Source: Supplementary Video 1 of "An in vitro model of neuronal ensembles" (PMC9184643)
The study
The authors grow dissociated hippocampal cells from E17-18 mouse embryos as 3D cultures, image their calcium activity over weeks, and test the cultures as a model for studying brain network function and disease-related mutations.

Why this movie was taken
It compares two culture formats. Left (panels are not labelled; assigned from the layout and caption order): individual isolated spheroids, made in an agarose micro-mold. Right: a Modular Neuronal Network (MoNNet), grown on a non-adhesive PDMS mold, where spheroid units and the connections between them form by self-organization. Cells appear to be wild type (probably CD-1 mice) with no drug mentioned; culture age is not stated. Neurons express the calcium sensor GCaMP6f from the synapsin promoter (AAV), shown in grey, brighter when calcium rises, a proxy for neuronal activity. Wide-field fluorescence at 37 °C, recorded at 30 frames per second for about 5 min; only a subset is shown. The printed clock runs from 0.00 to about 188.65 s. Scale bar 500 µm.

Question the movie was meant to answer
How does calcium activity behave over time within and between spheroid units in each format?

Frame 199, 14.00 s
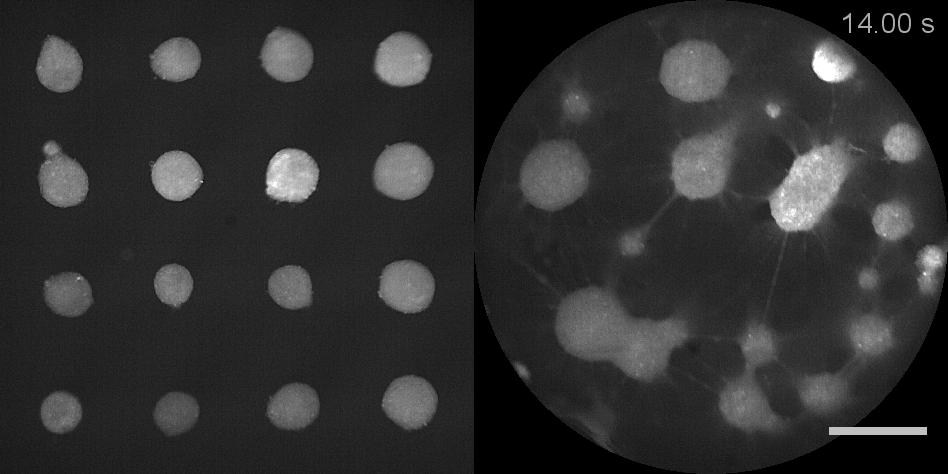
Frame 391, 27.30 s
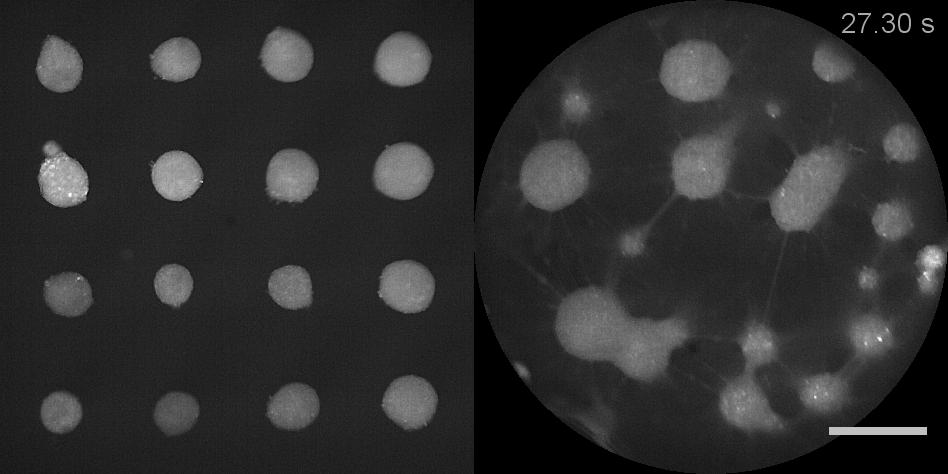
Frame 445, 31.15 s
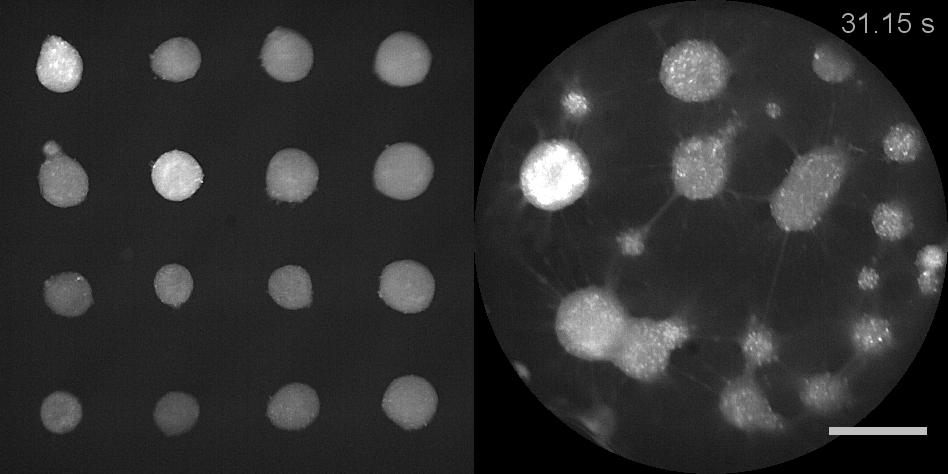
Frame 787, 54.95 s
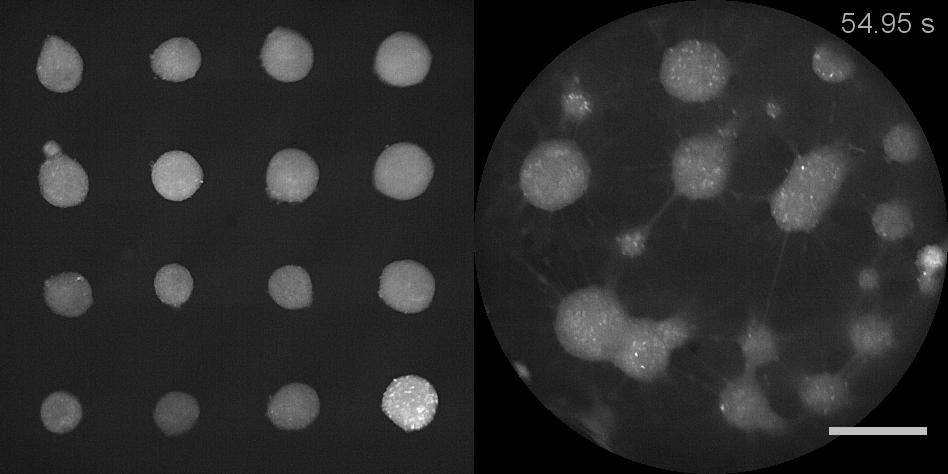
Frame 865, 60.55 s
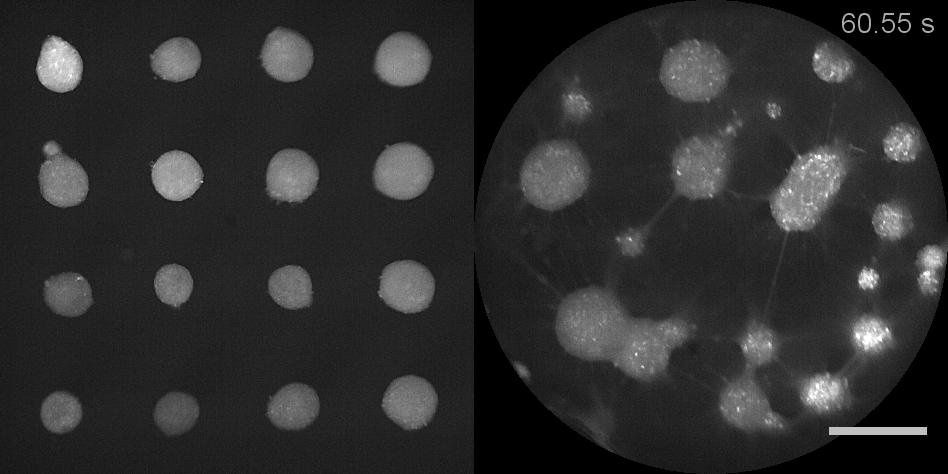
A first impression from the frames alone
The same few neurons seem to light up 1-2 s after a network event, in the gap where a second burst may start. Seen: in the right unit of the four-unit group, a few compact bright cells recur at what look like the same positions at 16.10, 26.95, 59.15, 86.10, 128.10, 129.15 and 161.00 s. An edge cell of the lower-right unit also reappears in place at 16.10, 59.15 and 86.10 s. Each time follows a shared event by about 1-2 s: 14.00, 24.85-25.20, 57.40, 84.00, 127.05 and 159.60 s. After the 14.00 and 84.00 s events, whose early frames are available, these cells are not conspicuous at 14.00 or 84.35 s. That suggests late onset, not just residual calcium. The frames at 59.15, 129.15 and 161.00 s come just before a second shared rise; 16.10 and 86.10 s are followed by none. Inference: a reproducible subset may fire late or persistently (rebound, asynchronous release or low-threshold pacemaker-like cells) and form a bridge that sometimes re-ignites the network. The notes describe paired bursts but no cells that could carry them. Many of these times are contact-sheet samples, so selection bias is possible.

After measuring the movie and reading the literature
Some neurons light up after the network burst
In one network of linked neuron balls, some recurring cells switched on roughly half a second to one second after a shared burst (34 of 58 measured responses began at least 0.35 s late), but why they are late is untested and nothing shows that they start the next burst.

What cannot be claimed comes first. No test here shows why the cells are late, what type they are, or that they cause a second burst. The only burst test, on seven events, went against that role.

What is seen is late onset. When a shared event reaches the small lower-right units, the unit flashes diffusely and dims; compact cells then switch on. At 84 s the clearest cell falls with its unit before jumping. In three units of one network, 34 of 58 responses reached half-rise at least 0.35 s after the event. Lateness dominates in five of seven events, but not at 127 s (4 of 13) or 160 s (2 of 9), two that the first reader relied on. Onsets are locked to shared events (69% against 17% for shifted data), yet 49 of 121 locked onsets are immediate.

'The same few neurons' is half right. Three cells respond in six of seven events, while within the active pool the choice of cells is not clearly non-random (p=0.07). Each cell tends to keep its own lag (0 of 5000 permutations, ten cells), but three units were pooled and no within-unit test was run.

Late cells also appear elsewhere: in some panels of all five other movies, including 67 of 220 responses in phase I isolated spheroids, and not in the isolated spheroids of this movie (0 of 424), whose events were all fairly large. Late responses are commoner after small than large unit rises in five of nine panels (here 0.56 against 0.25), but not in the pre-drug recording (0.21 against 0.24), about equal in Df16 and zero in both bins in two panels. A quarter of large-rise responses here are still late. Under bicuculline late cells nearly vanish (1 of 1153, against 29 of 125 before), in one culture with unmatched firing. A role for inhibition is therefore possible.

I infer delayed recruitment of excitable cells, favoured by weak local events, at about even odds. The bridge to a second burst is unsupported: 10, 7, 4 and 2 late cells with a second burst, 4, 4 and 3 without, and other units often lead.

I found no latency analysis in the source paper's passages or Fig. 1; Supplementary Figs 1-2 could not be opened and Figs 2-7 were not viewed. The nearest opened work shows conditional, delayed propagation between clusters and its loss under bicuculline. Single-cell lag behind the cell's own cluster is what remains. The decisive step is 30 Hz raw data with size-matched events, with and without GABA block.

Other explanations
1. Slow decay only: rejected for the clear unsaturated cases (cells rise from near zero), but residual signal does account for part of what the reader saw at 161.00 s. Under 5% for the clear cases.
2. Saturation or haze hiding earlier activity: real for big events (0.35, 27.65, 59.85, 104.65, 161.35 s); not for 14.0, 84.0, 98.7 s, where the unit rises 10-20 levels. About 5-10% overall.
3. Slow or overfilled indicator: could stretch rise and decay; does not give a flat or falling trace followed by a jump. About 10%.
4. GABA-dependent delay (rebound, release from inhibition): bicuculline 1/1153 late versus 29/125 before. In the large bin alone it is still about 0 of 1151 versus 0.24 of 29, so size bin alone does not explain it; but the 29 are few, one culture, rises within the bin are unmatched and the panel fires far more. Phase I isolated spheroids and other cultures do not test it. About 20%.
5. Bridge to a second burst: late cells in the three units were 10, 7, 4, 2 in the four events followed by one within 3 s and 4, 4, 3 in the three that were not. Overlapping, and two of the four double events have mostly immediate cells. Other units had the largest rise at 27.65, 29.05 and 129.5 s; no unit mean rises clearly beforehand. Late cells also occur near 152-155 s without an immediate large burst. Against it: the lower-right units do lead or co-lead at 59.5 and 161.35 s, and 0.35 s sampling hides order. Under 10%.
6. Glial calcium: synapsin-driven sensor and sub-second jumps argue against; about 3%, no marker.

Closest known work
Nearest, opened by passages: PMC4841573, clustered rat cortical cultures on electrodes. Weak bursts often fail to drive the next cluster; cluster delays are tens to hundreds of ms and the last cluster can start after the first has stopped; bicuculline gives network-wide synchrony; it cites 'aborted bursts' in uniform cultures that always activate the same sub-population. Left as new: single imaged cells lagging their own cluster's signal by about 0.35-1.4 s.
PMC4815764 (opened by passages): bursts share partly invariant sub-population sequences, on electrodes.
PMC11589196 (opened by passages): asynchronous release, NMDA current or facilitation carry excitation to the next burst fragment; reviews Lau and Bi 2005. The reader's bridge idea is thus known as a mechanism; identified late cells are not shown in what I read.
PMC5802926 (superbursts) and PMC10534818 (3D clusters): abstracts only, not opened. Five searches only.

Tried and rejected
Duplicate or spliced frames: none. Slow decay alone: rejected for clear cases. Random timing: rejected, though this shows locking rather than lateness. Fixed membership: not supported inside the active pool (p=0.07). Restriction to lower-right units: rejected, e.g. (345,157) at 104.6 s. Restriction to connected networks: rejected, V3 phase I isolated spheroids 67/220. 'Missing whenever a unit fires strongly', in my first draft: withdrawn, 0.25 of 95 large-rise responses in the main network and 0.21 of 141 at DIV64 are late. Re-identifying cells in V2 phase II (looks like the same dish): few, large events, not informative. Bridge to second burst: not supported.

